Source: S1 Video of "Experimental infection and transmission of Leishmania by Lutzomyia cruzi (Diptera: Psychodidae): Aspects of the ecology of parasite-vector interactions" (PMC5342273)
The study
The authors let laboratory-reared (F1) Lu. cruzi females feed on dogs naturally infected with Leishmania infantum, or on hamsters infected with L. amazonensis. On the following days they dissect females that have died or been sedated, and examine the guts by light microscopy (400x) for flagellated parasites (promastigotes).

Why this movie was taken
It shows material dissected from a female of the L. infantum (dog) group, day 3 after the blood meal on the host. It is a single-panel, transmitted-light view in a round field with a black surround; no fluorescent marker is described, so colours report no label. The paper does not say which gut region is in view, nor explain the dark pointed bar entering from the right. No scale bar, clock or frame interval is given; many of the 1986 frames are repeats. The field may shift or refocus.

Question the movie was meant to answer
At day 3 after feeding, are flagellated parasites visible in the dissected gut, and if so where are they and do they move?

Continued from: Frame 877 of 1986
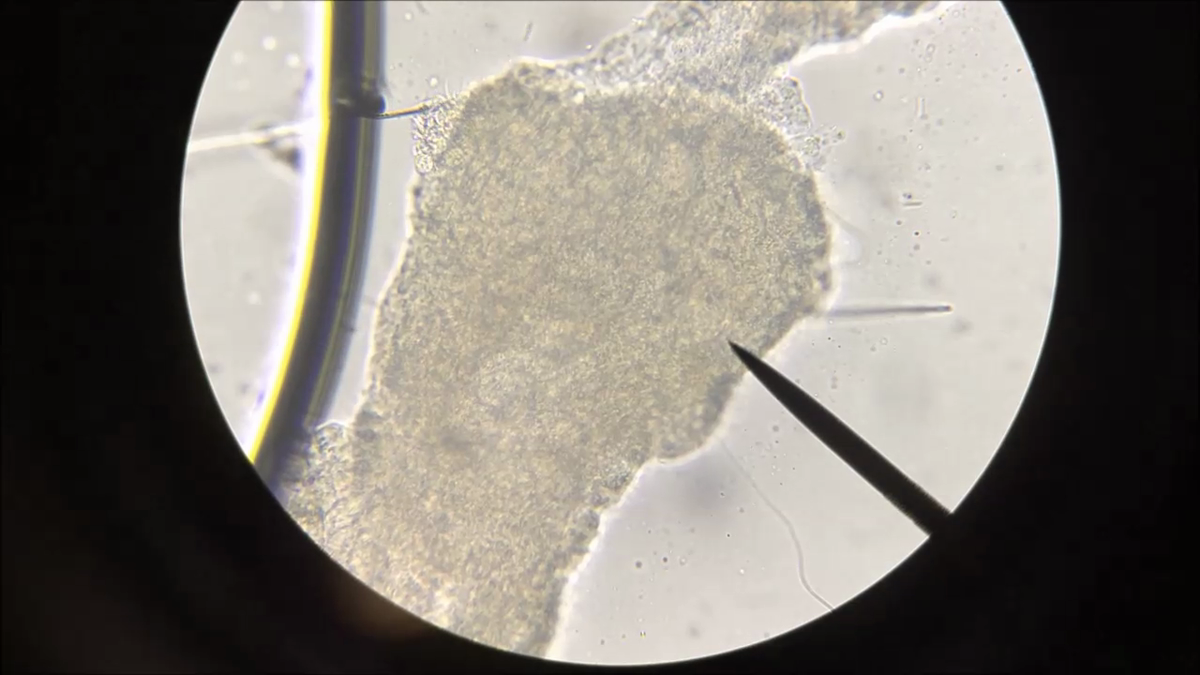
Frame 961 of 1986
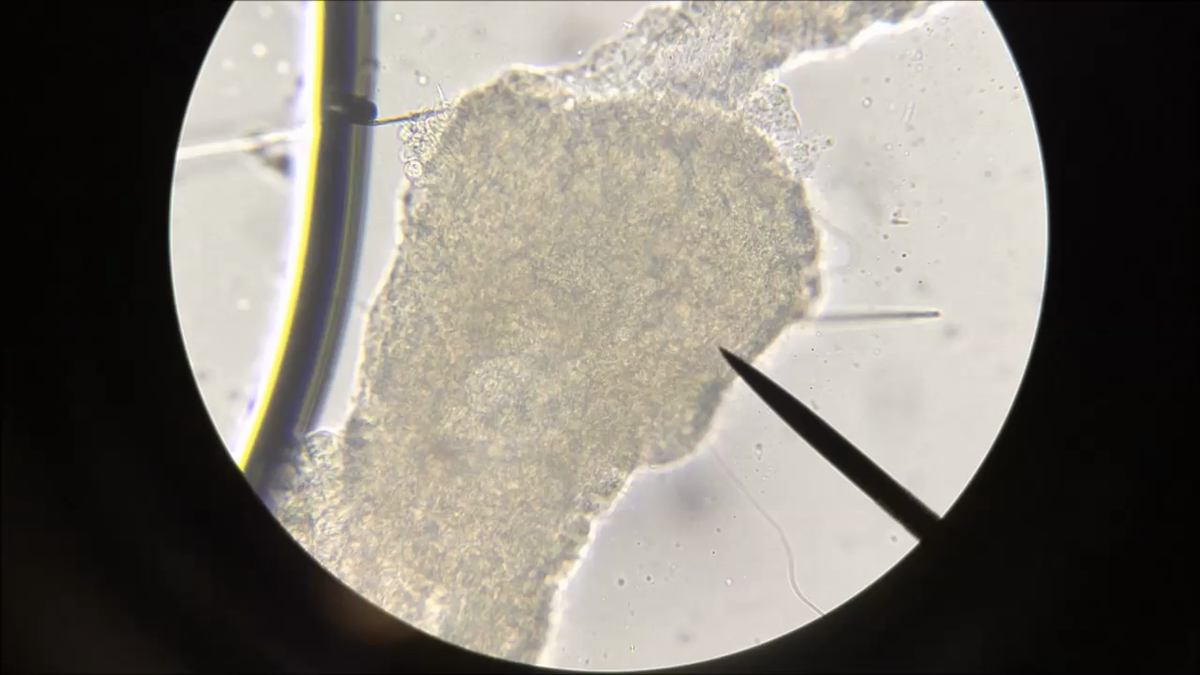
Two kinds of movement are now plain. Beside the gut's upper corner, promastigotes move by themselves: a slender body stands in the fluid past a round grain, swings over onto the corner and ends upright above the bristle, while small dark bodies pass near the bristle's outer end. Their angles change from moment to moment although bristle and round cells stay put, so flagellar beating is the fitting cause.

Beyond the rounded end, by contrast, the rod and the short dark body beside it slide slowly toward the fixed spike, and the rounded grains next to them slide about as far. The rod tilts and then lies crosswise again, and its companion turns more upright. Two immobile parasites, perhaps joined, or loosely stuck debris rocking in the current would both do this; neither makes headway of its own.

The gut does not contract or empty, and no single parasite is resolved inside it, although its fine grain keeps rearranging.

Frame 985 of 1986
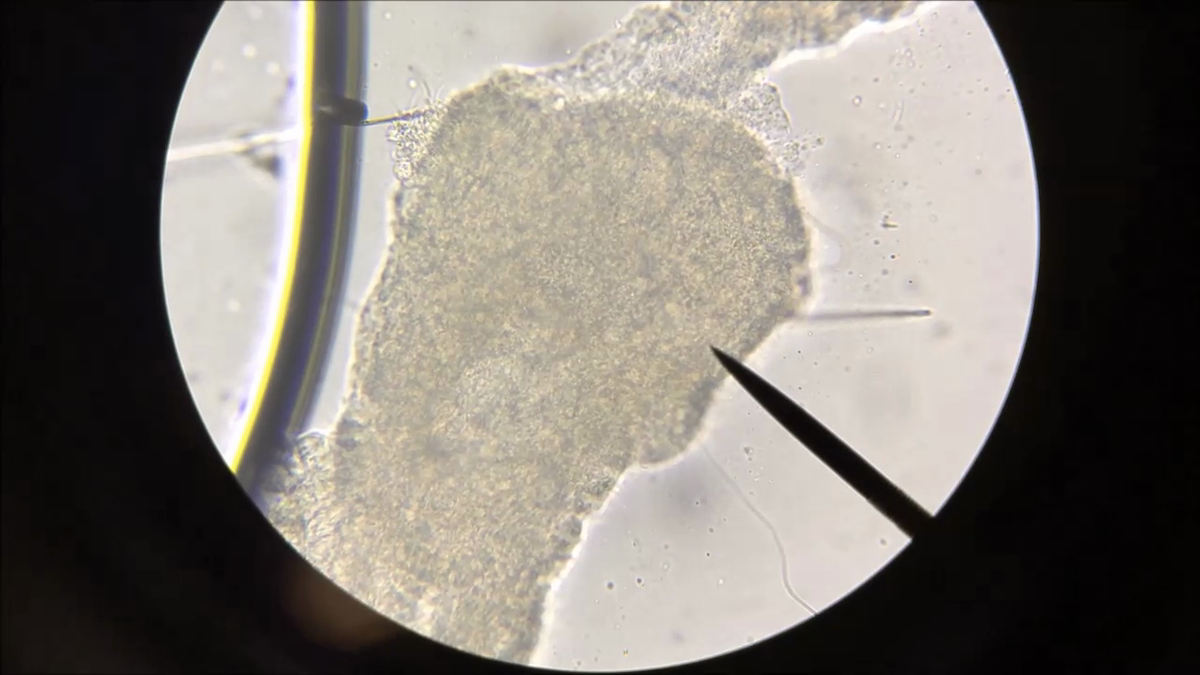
Promastigotes at the gut's upper corner keep changing places even over this short interval. Above the bristle a single slender body gives way to two or three that lean together, then to a pair forming a V, then to one curved dark body with paler ones beside it. A bright round grain and a dark one close by keep their positions, and the bristle stays sharp, so the bodies themselves are moving. Cells that stay at the edge but alter their tilt this fast are probably beating while caught or held at one end.

The rod in the open fluid and its companion keep nearly the same arrangement; their slow drift is too small to see over so few frames, and they show no swimming.

The tissue, spike and bristle shift together with the field, so the gut neither contracts nor empties. Its interior looks streakier near the rounded end while its pale patch softens. No single parasite is resolved inside the tissue.

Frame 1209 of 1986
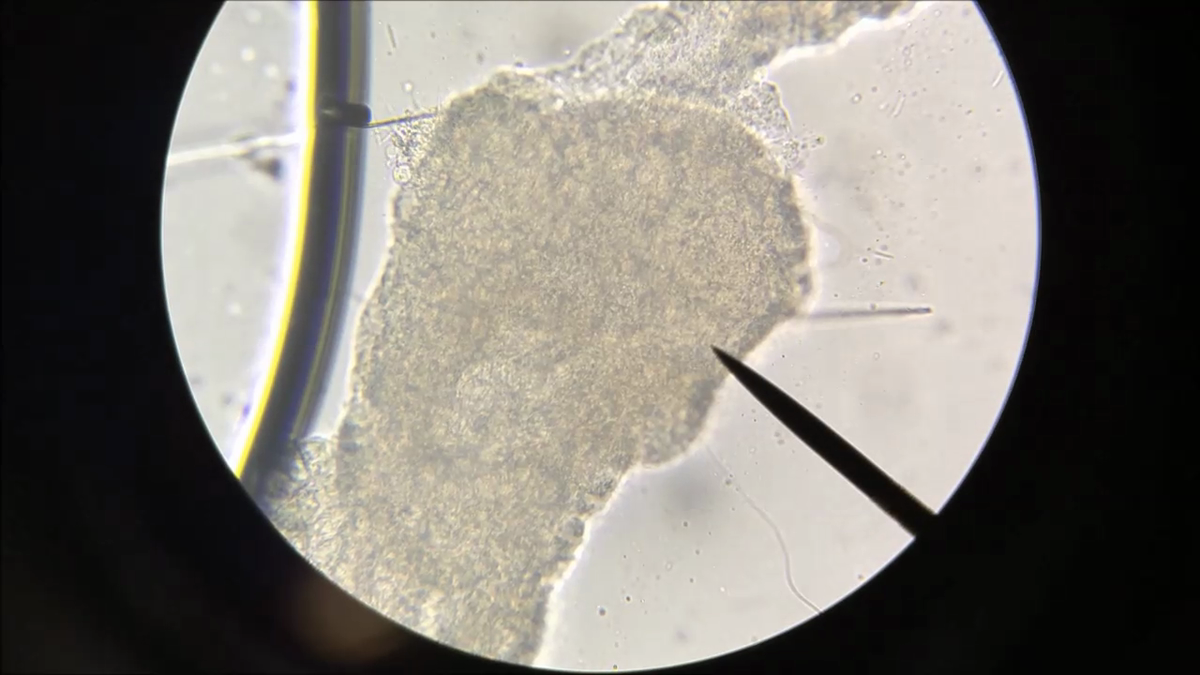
Promastigotes swim away from the gut's upper corner in several directions. Around the start of the interval, bodies push out below the bristle into the narrow space while others spread above it. Later a dark, slender body lifts away from the round grain above the bristle and swims straight off through the fluid until it leaves the view, and pale curved ones follow from the corner. Toward the end, another dark body is heading the same way. The round grain stays almost still beside them, so flagella and not the current carry these cells. They come from the loose clump at the corner, which still holds more, so the gut contents are probably being released there.

In the open fluid beyond the rounded end, the rod and neighbouring grains slide steadily toward the fixed spike, as before. Slim pale bodies near the field's far edge keep their place. These may be dead or stuck parasites, or debris.

The gut does not contract or empty. Its fine inner grain keeps rearranging while the rim holds, so living parasites inside are likely, but none is resolved.

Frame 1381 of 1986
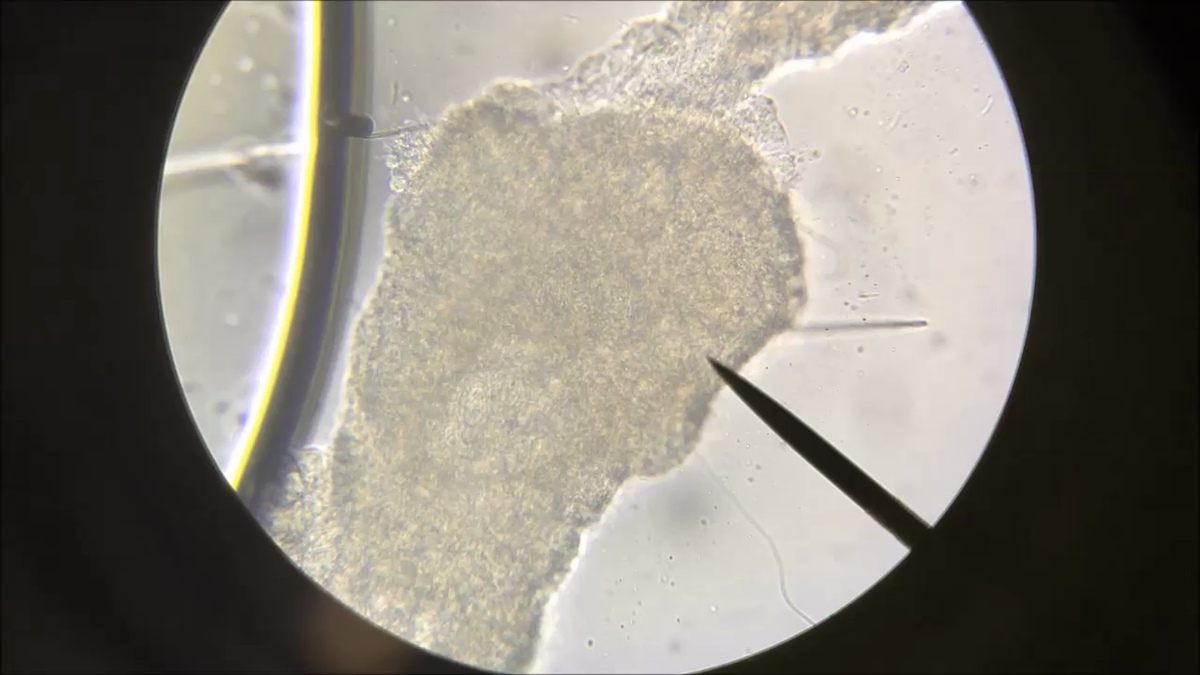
Promastigotes still come and go at the gut's upper corner while the current carries the rest. Pale bodies reach out beside the round cells and withdraw or leave, a dark body with a thin extension leans out above the bristle and swings back toward it, and another travels along the narrow space farther down. The bristle and the largest round cell stay recognisable, so these are moving cells, though changing light blurs the last part.

Beyond the rounded end, the rod roughly halves its distance to the fixed spike at a slow, even pace, and the round grains beside it keep company, one crossing the spike's line ahead of it. On the way rod and companion overlap into what looks like one short, dark body with a thin extension, then separate again. Inert rods tumbling in and out of overlap explain this fully; nothing here shows propulsion.

The clump at the gut's rounded end is made of round cells or vesicles that do not move. The narrow space beside the opposite flank has shrunk to about half its first width as the curved edge advances. The gut does not contract or empty, and no single parasite is resolved inside it.

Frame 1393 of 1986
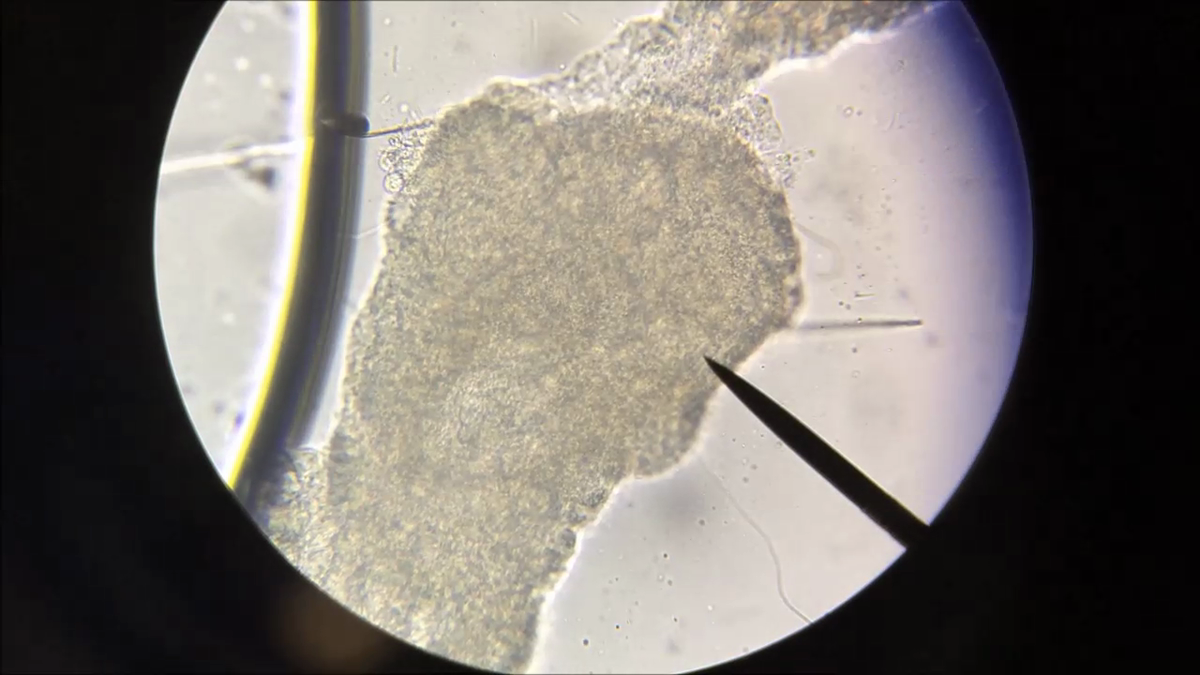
A promastigote swims away from the gut's upper corner within this brief interval. A slender, slightly curved dark body beside the round grain above the bristle moves steadily out through the fluid by more than its own length, while the grain shifts far less. Another, paler body stands on the corner and swings toward the tissue, and a short pale one appears between them. Below, a long, fine body stretches across the narrow space. Light and focus change at the same time, so its arrival cannot be dated exactly, but the steady travel of the dark body cannot come from focus. Cells swimming this freely have living flagella, although none is resolved as a separate thread.

In the open fluid, the rod keeps its arrangement and nearly its distance from the spike, and slim bodies near the far edge keep their tilt; none swims. The refocusing also makes a pale, folded outline beside the rounded end clearer, probably a membrane or film. The tissue neither contracts nor empties, and no single parasite is resolved inside it.

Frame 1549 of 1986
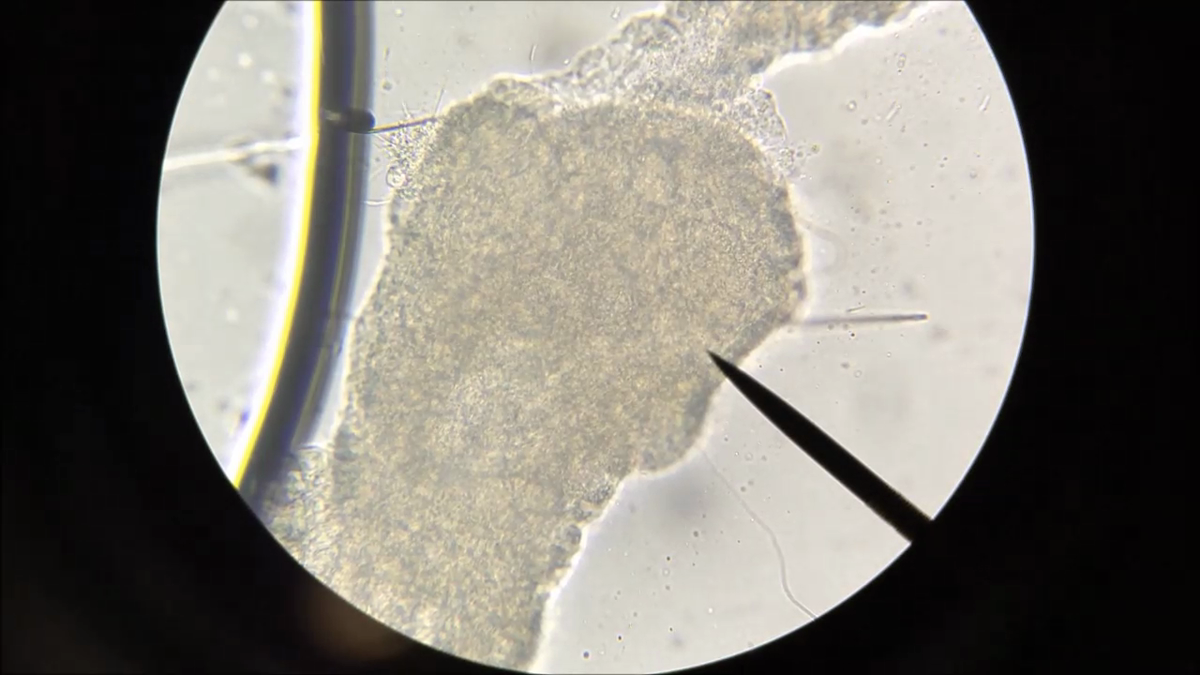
Promastigotes keep leaving and lingering at the gut's upper corner. Early on, slender bodies swim off through the fluid above the bristle; later a new fringe of them stands there, one long and upright by the end. Below, pale bodies reach from just under the largest round cell toward the thick curved edge and change angle there. Bristle and round cell stay in place, so this is the cells' own movement. The narrow space they use is now about half its first width, because the curved edge has crept closer while the tissue margin has hardly shifted; a drying or bubble-filled preparation would do this.

Beyond the rounded end, the rod drifts steadily until it lies just above the spike, and nearby grains also pass the spike's line. The slim pale bodies near the far edge keep their place and tilt while small dark grains drift past them, so they probably rest on the glass: immobile parasites or debris.

The gut does not contract or empty. Its fine inner grain keeps changing while the rim holds, but no single parasite is resolved.

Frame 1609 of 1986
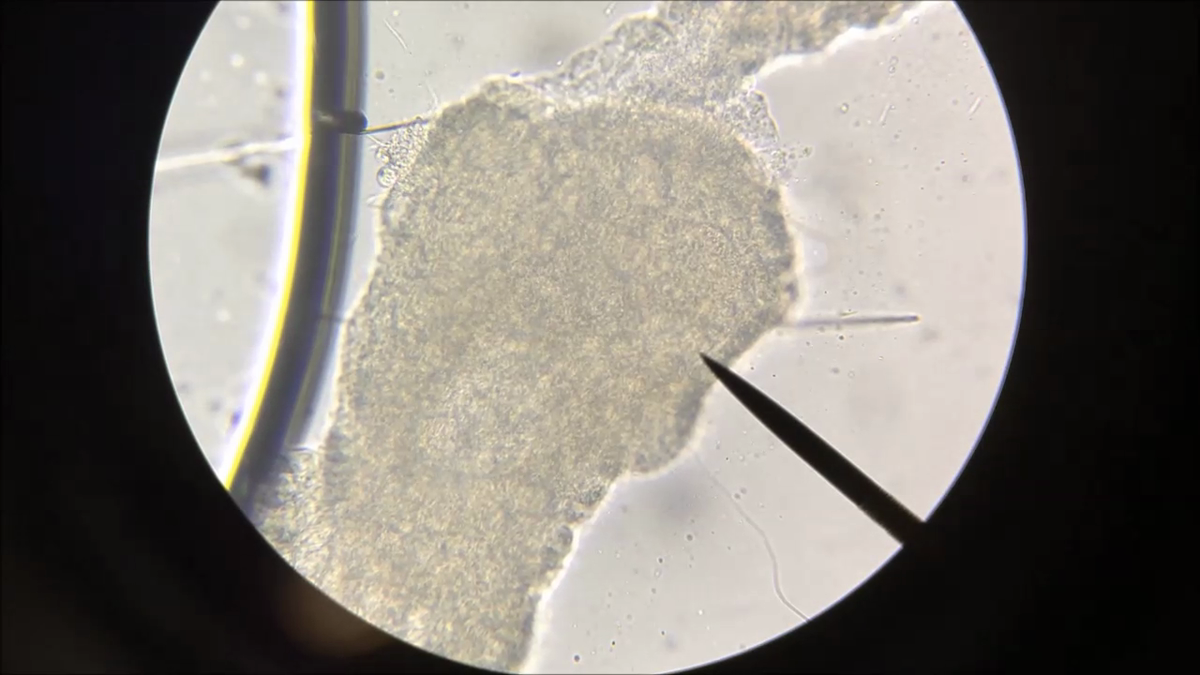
A long promastigote swims clear of the gut and can be followed all the way. It rises from the corner above the bristle, turns, and moves out through the fluid as a stretched, slightly wavy body, covering more than its own length by the end. The round grain beside it hardly moves, so the cell drives itself, and its long, slim shape would suit the nectomonad forms that appear around this time in other sand flies, though shape alone cannot fix the stage. No flagellum can be told apart from the body with certainty.

Other cells are active in the narrow space between the gut's upper flank and the thick curved edge: pale bodies pivot just below the largest round cell, and a small dark body with a thin extension travels farther down.

By contrast, slim bodies near the field's far edge keep their tilt and place, and the rod by the spike only drifts, so immobile parasites or debris remain possible there. The gut neither contracts nor empties, and no single parasite is resolved in its shifting interior texture.

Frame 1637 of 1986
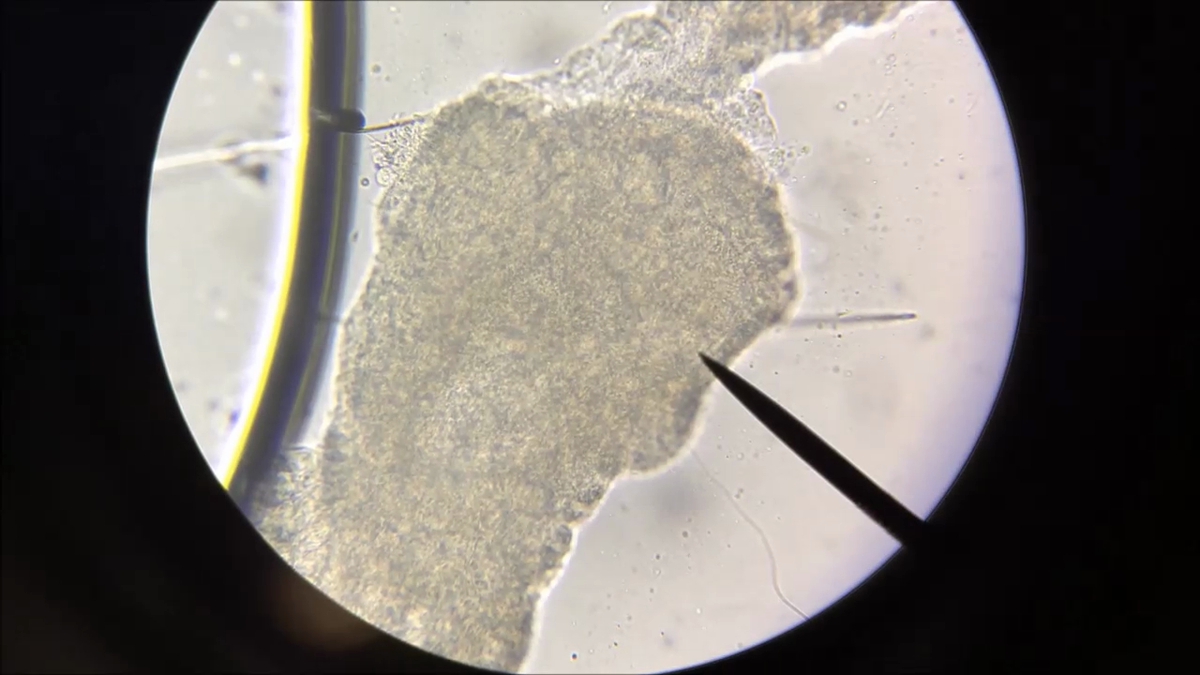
The long promastigote finishes swimming out of view above the bristle early in this interval, still moving away from the gut while the round grain behind it stays. After that the corner is quieter: short projections remain on the bristle and among the round cells, and pale bodies below the largest round cell change angle. Near the end, small dark bodies appear in the narrow space. One passes on downward; the other is compact and ring-like beside the round cell, which could be a promastigote seen end-on, a rounded one or a grain.

Beyond the rounded end, the rod now lies along the spike and barely advances, as do its neighbouring grains; it shows no swimming. The slim bodies near the far edge also keep their tilt and place, one fading only as shadow enters the field. The gut neither contracts nor empties, and no single parasite is resolved inside it.

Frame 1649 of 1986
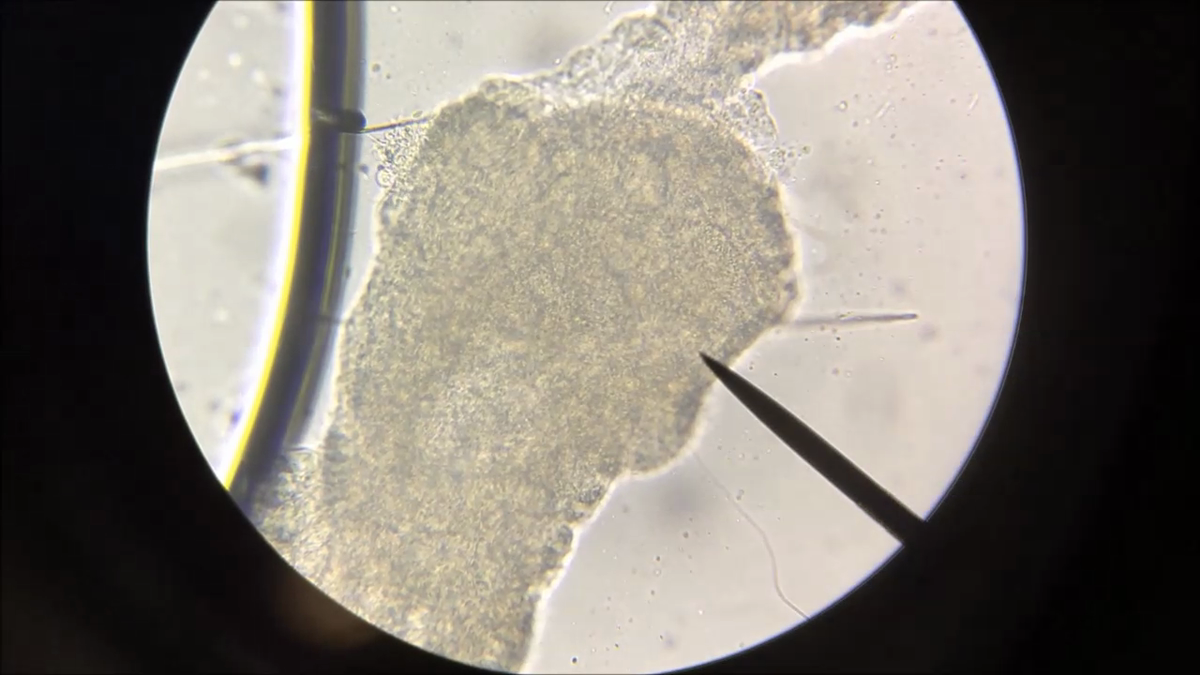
The gut preparation shows little biological change over this brief interval. Beside the upper corner, the small, compact, dark body in the narrow space moves slowly toward the round cells and blurs as it leaves the focal plane; it neither elongates nor swims off. A rounded or end-on promastigote could drift like this, but so could a grain. Short projections on the bristle change little.

The tissue neither contracts nor empties, and the fluid beyond its rounded end is nearly still: the rod remains along the spike and the grains around it keep their pattern. If the rod is a promastigote, it is not swimming.

Near the field's far edge, the slim, slanting bodies are plain again once the passing shadow clears, in the same place and tilt, which shows that one had faded only through shading. Their stillness fits immobile parasites or debris equally well. No single parasite is seen inside the tissue.

